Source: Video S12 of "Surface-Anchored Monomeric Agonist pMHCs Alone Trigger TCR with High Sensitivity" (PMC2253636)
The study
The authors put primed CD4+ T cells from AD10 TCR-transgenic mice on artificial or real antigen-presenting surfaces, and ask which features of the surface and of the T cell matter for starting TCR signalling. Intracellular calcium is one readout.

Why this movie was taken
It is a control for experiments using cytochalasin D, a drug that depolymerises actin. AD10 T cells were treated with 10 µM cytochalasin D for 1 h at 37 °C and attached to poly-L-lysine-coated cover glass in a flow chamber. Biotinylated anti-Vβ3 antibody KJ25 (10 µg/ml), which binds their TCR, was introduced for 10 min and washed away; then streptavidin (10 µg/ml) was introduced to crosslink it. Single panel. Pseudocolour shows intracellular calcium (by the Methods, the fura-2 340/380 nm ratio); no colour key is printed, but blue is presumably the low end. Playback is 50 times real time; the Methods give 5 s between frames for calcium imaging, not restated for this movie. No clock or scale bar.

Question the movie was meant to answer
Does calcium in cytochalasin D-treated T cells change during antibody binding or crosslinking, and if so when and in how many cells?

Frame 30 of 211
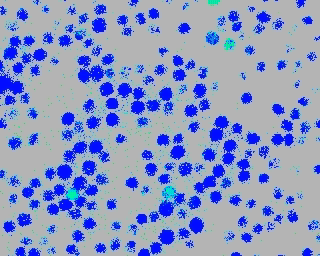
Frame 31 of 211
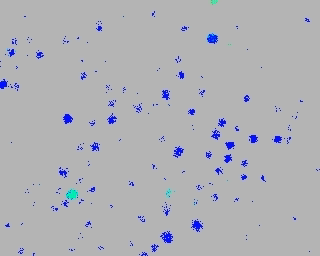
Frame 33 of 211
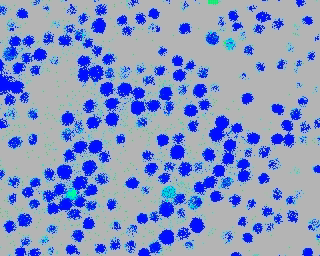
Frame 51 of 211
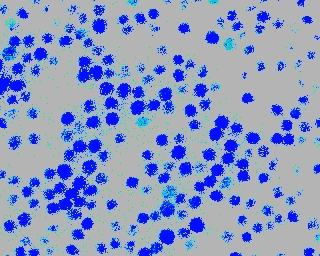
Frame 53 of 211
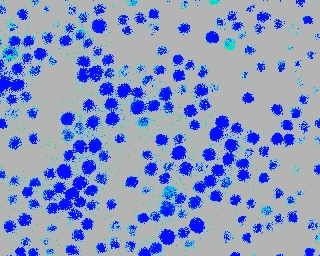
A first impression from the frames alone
Asynchronous, sometimes repeated calcium transients before the population response. Seen: a minority of cells rise one at a time. The lower-left responder is up in frames 25-33, at rest in frames 51-55, up again in frames 67-97 and at rest by frame 103. The lower-middle cell stays raised for minutes. The cell at the right side of the lower-left cluster jumps to a high ratio by frame 115 and is nearly clear by frame 125. Resting cells detected equally well in the same frames argue against an offset. Inference: bivalent KJ25 may pair TCRs weakly and push single cells over threshold without actin. Spontaneous store cycling or a drug effect fits too. The baseline before the first event is short.

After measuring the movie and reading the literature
Few drug-treated T cells flicker before crosslinking
Before the crosslinker acts, 17-21 of 161 actin-disrupted T cells show small, separately timed calcium rises; the authors already note that a few cells do this, and the cause is untested.

What cannot be tested comes first. No movie here shows Fab, isotype or no antibody on poly-lysine, and antibody entry is unmarked, so the first reader's decisive test cannot be made and the cause stays open.

The observation holds. T cells treated with cytochalasin D were given a biotinylated anti-TCR antibody, then streptavidin. Before the mass response near frame 160, 21 of 161 well-detected cells had 28 small rises, six cells more than once. With a stricter, matched baseline the count is 20 rises in 17 cells against 3 falls in 2. The lower-left cell is up in frames 26-38, at rest near 43-55, weakly up from about 67 to 98 and at rest by 103; the other named cells also check out. When detection collapses at frames 31-32 that cell is still visible and green. Rises are small, mostly 16-56 degrees of hue against about 193 after streptavidin.

What causes them? Weak signalling by bivalent antibody alone is my best guess at about 50%. Untreated cells given the antibody also rise before streptavidin, and in larger numbers: a maximum of 0.485 of objects in S11 and 0.83 in S13, against 0.065 in S12, each measured against its own early level. Treated cells without this antibody show none (S10). Evidence against me is substantial. The event rate in S12 is 1.55 per 100 cell-minutes before frame 31 and 1.56 after, so no antibody onset is visible unless it preceded frame 7. S10 and S2 sit at the bottom of the colour scale, where small rises would be hidden, and S10 has antigen-presenting cells. Spontaneous signals, known in T cells without antigen, are therefore a serious rival at 30%. Drug effects, flow and display artefacts are less likely.

The source paper states the core result: the legend of this movie says a few T cells fluxed calcium at low levels during incubation, and S11 and S13 repeat it. Figures 2, 5 and 7 do not show this experiment. Counts, timing and repeats are added detail.

The contrast between movies is the only wider lead. The paper reports crosslinked flux unaffected by the drug, yet the antibody-only phase is weaker in the one treated movie. Part of that gap was display offset: with each frame's own resting level removed, it is 0.37 (S11) and 0.60 (S13) against 0.06 (S12). A review notes that actin loss stops calcium on surfaces but prolongs it after crosslinking in solution. With one treated movie and no common scale, I put this reading at 0.25.

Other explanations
1. Spontaneous Orai/store signals, about 30%. For: the steady event rate in S12; 5 events start before frame 31; cell-intrinsic transients without antigen are published (PMC5747518). Against: none in S10 or S2 (floored displays, so weak), and S11 and S13 rise to about half or more of objects.
2. Cytochalasin D itself or damaged cells, about 8%. Against: untreated cells rise too (S11, S13), S10 is silent, most responders return to baseline, and responders still reach a streptavidin peak of 211 deg against 206 in the others.
3. Flow or poly-lysine contact, about 8%. For: early drift, shift near 117, events starting 106-123. Against: onsets are spread and neighbours do not rise together; rate does not increase after 117.
4. Display or segmentation artefact, about 4%. Against: matched sign-flip, 20 rises to 3 falls, and behaviour in dropout frames.

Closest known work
Nearest: PMC2253636 (source; passages and Figures 2, 5, 7 opened): same movie, "a few T cells fluxed ... at low levels". New over it: only count, timing, repeats and the S11/S12 contrast.
PMC5747518 (passages read): spontaneous, Orai1-linked and partly MHC-independent calcium events in T cells without antigen, including cell-wide ones. Same: asynchronous rises. Differs: intact actin, motile cells, no anti-TCR antibody.
PMC4779853 (review, passages read): actin depolymerisation stops calcium in 2D settings but prolongs it when TCR is crosslinked in solution (its ref. 135, not opened). Differs: the passages do not treat bivalent antibody alone in single cells.
PMC3893272 (abstract and some passages): heterogeneous calcium in Jurkat cells on antibody-coated surfaces; no actin drug.
PMC11392757 (abstract; opened, no calcium matches): bivalent anti-CD3 formats stimulate T cells.

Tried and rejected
Frame-wide offset or lamp change: rejected. Neighbour-to-neighbour spread: no clustering (p=0.55). Display offset as the whole S11/S12 gap: S11 and S13 do rest higher than S12, and subtracting each frame's own 20th percentile cuts the S11 maximum to 0.37 and S13 to 0.60, against 0.06 in S12, so the gap shrinks but stays; the fixed-threshold figure of 0.63 against 0.08 overstated it. Fixing KJ25 entry: frame-117 shift suggests a wash from then and entry near the start, but the frame-31 dropout fits too; left open. S10 as a clean negative: downgraded for its display floor. Tracking S11 and S13 cells: they move and clump, so per-frame object fractions were used.

